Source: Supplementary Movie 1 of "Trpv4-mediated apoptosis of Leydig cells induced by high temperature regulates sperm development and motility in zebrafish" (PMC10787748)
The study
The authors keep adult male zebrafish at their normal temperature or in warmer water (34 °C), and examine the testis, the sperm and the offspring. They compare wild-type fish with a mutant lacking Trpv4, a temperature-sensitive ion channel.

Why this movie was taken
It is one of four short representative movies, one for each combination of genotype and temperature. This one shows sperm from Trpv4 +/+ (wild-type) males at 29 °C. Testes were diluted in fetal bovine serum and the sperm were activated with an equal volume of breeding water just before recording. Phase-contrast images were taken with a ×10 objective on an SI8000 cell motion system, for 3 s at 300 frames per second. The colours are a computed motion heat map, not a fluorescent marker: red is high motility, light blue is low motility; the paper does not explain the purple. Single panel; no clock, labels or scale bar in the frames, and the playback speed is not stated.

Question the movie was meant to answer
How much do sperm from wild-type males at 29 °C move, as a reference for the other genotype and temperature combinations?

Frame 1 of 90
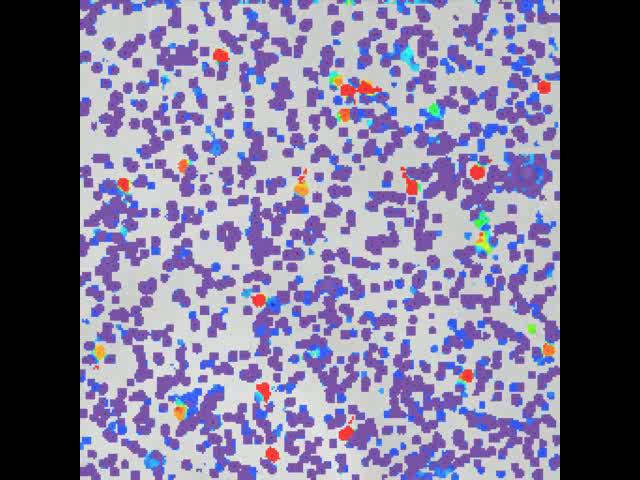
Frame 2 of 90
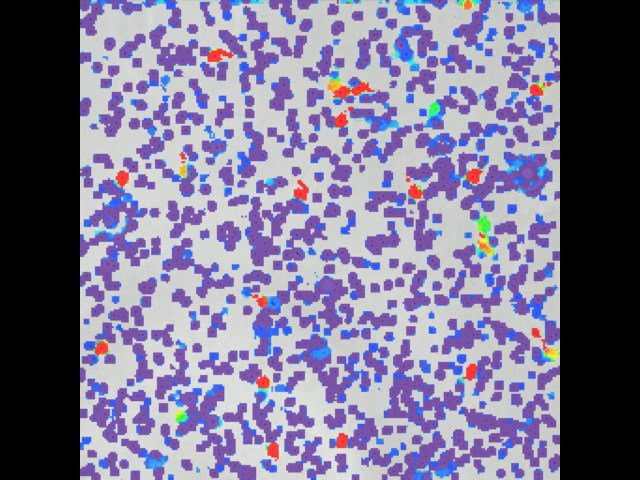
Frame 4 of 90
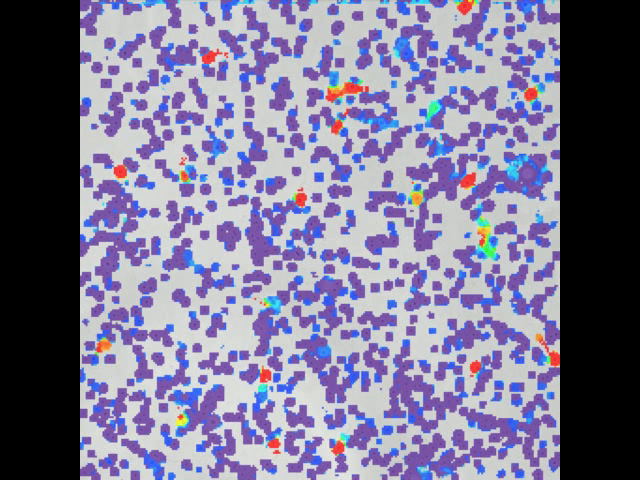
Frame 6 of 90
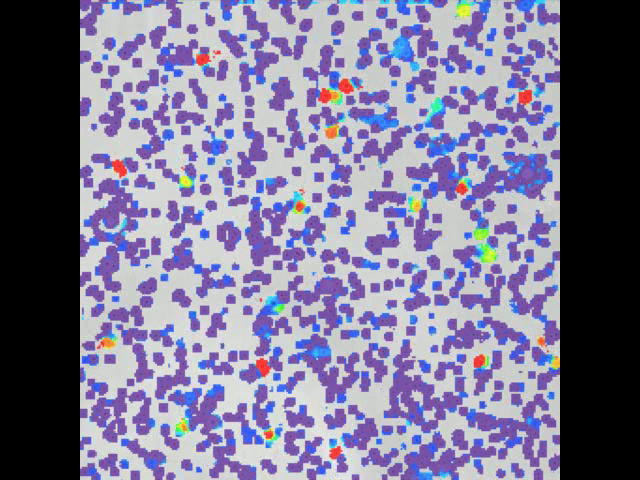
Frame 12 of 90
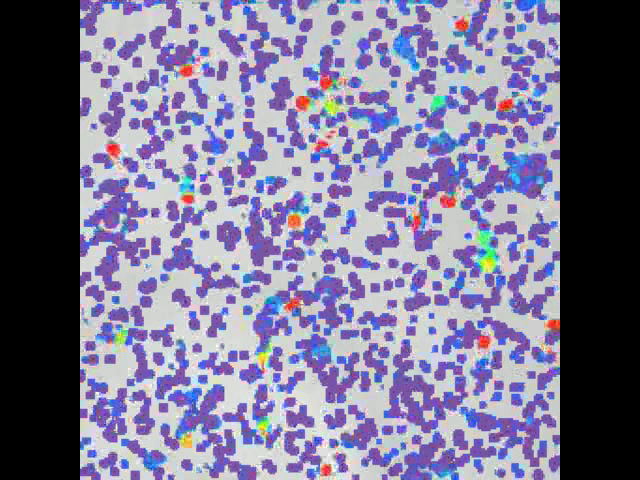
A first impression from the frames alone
Large steady loops are common, so the population mixes curved and straight swimmers. Seen: several sperm turn continuously over the whole movie. One left of centre goes right, up near frame 34, left near frame 60 and down by frame 80-90, almost a full loop eight to nine cell widths across. One in the upper left goes down-left, down, right by about frame 51 and up by about frame 80, well over a half turn. One in the left third goes right, up near frame 44 and left by about frame 70. Others nearby, such as the sperm descending the left side and the late recruit, stay nearly straight. Over the short steps used for the notes these arcs looked straight. Inference: at least two steering states, or a continuum of beat asymmetry, coexist in one wild-type sample. Motility score alone would miss this, because circling and straight cells both reach the top of the scale. If Trpv4 carries Ca2+ in sperm, curvature could be a more informative readout than score, but this movie cannot show that.

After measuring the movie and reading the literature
Control fish sperm: mostly straight, some loop
In one normal-temperature wild-type recording, 16 of 22 well-followed zebrafish sperm swim nearly straight and 5 turn steadily by more than a quarter circle; the paper already draws this field as tracks and reports that heat makes sperm swim in small circles.

The first reader saw several wild-type sperm at 29 °C turning through large loops beside cells that swim straight. The mixture is real but the wording is too strong. Of 22 well-followed cells, 16 swam almost straight, five turned more than 90 degrees and two more than 180. Simulated straight swimmers with the measured jitter never turned more than 19 degrees; a null in which all cells share the same turns allows up to four, so the excess is modest.

The named examples hold up unequally. The left-third cell turns 186 degrees in one unbroken track, though with corners. The upper-left cell turns well over half a circle, but across a tracker break bridged only by eye. The left-of-centre cell is clean for its first half and then merges with crossing cells twice; its near-full loop is probable, not shown. The clearest loop, at lower right, turns 569 degrees and was not listed.

In this field each cell tends to keep its own signed curvature: the two halves of a track agree in sign in 18 of 22 cells (rho 0.77), and curvature is unrelated to speed. This is weaker in movie 3 (32 of 52 cells). Whether there are two steering states or a continuum is undecided, because mixture models disagree. Unequal beat asymmetry is a sensible but untested cause; no flagellum is resolved. Within this movie curved and straight cells are about equally red, so here the score does hide path shape.

The companion movies give the larger effect. In wild type at 34 °C, eight of nine tracks turn more than 180 degrees, with median curvature 3.35 against 0.14 degrees per pixel (p 0.00006, cells as units, one movie each). The two mutant movies stay mixed. The circling cells at 34 °C are also slower and rarely red, so there the score changes too.

The paper already contains this. It states that heat-exposed wild-type sperm follow small circular trajectories, unlike mutants. Fig. 4b draws what is by eye this very field, loops included, and Supplementary Fig. 10c shows it again. Another 29 °C control is even more curved. What remains is a curvature number. Mixed circular and linear paths are also described in another fish. That curvature reports Trpv4 inside sperm is not supported: genotypes do not differ at 29 °C (p 0.38), and the authors favour control by Leydig cells. This is an ordinary, already illustrated property.

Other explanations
1. Identity swaps create the loops. For: one of 23 long tracks was a swap, and two of three named loops break at encounters. Against: the left-third and lower-right loops are continuous, and circles are plain in sparse movie 2. As full explanation: 3%.
2. Random wandering or jitter. Against: a check nulls and a check persistence. For: the pooled null is only modestly exceeded, and persistence is weak in movie 3. 10%.
3. Two discrete steering states. Signed-curvature BIC supports two groups; log-curvature BIC does not; 22 cells are too few. 25% (undetermined remainder 15%).
4. Collisions or sticking deflect some cells. For: the left-third cell has sharp corners among immotile cells. Contributor, 25%; cannot give repeated full circles. Contacts were not measured.
5. Curvature reports Trpv4 inside sperm. Not supported: wild type and mutant at 29 °C do not differ (p 0.38). The authors favour endocrine regulation by Leydig cells; directly warmed isolated sperm did not lose motility and their tracks stay mixed. No test of Trpv4 in sperm is possible from the movies.

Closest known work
Nearest: PMC10787748 (source; passages and figures opened). Same field and tracks drawn, heat-induced circling stated. Left as new: only the per-cell curvature numbers.
PMC13440221 (passages opened): the fish Piaractus mesopotamicus has circular, semicircular, S-shaped and linear sperm paths; same kind of mixture, different species and a time course after activation.
PMC9603624 (passages opened): seabream; blockers of several K+, Ca2+-permeable and mechanosensitive channels change turning angle; marine and pharmacological.
PMC4354980 (passages opened): mouse sperm; non-rolling cells with asymmetric beats circle, rolling cells go straight; a candidate mechanism not tested here.
PMC6051745 and PMC11335209: abstract openings only; TRPV4 in human and marine fish sperm.

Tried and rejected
Results against my reading: the pooled-turn null reaches 4 of 23 against 5 observed; persistence is weak in movie 3 and absent among its straighter cells; mixture models disagree on one or two groups; my guided tracker lost the left-of-centre cell at frame 18 and the upper-left cell at frame 32; one long track was a swap.
Rejected: swaps as the cause of all loops; jitter as the cause of loops. Common handedness: not supported, counter-clockwise to clockwise 4:1, 5:3, 4:7 and 9:11 in movies 1-4. Score blind to curvature everywhere: holds in movie 1 only; movie 2 circlers are slower (4.1 v 5.8 px per distinct frame) and red in only 0-0.4 of frames. Movie 1 v movie 4: p 0.050 with the swapped track, 0.072 without; not claimed. Movies 3 and 4 are crowded and may contain swaps. No test across fish is possible from one movie per condition.

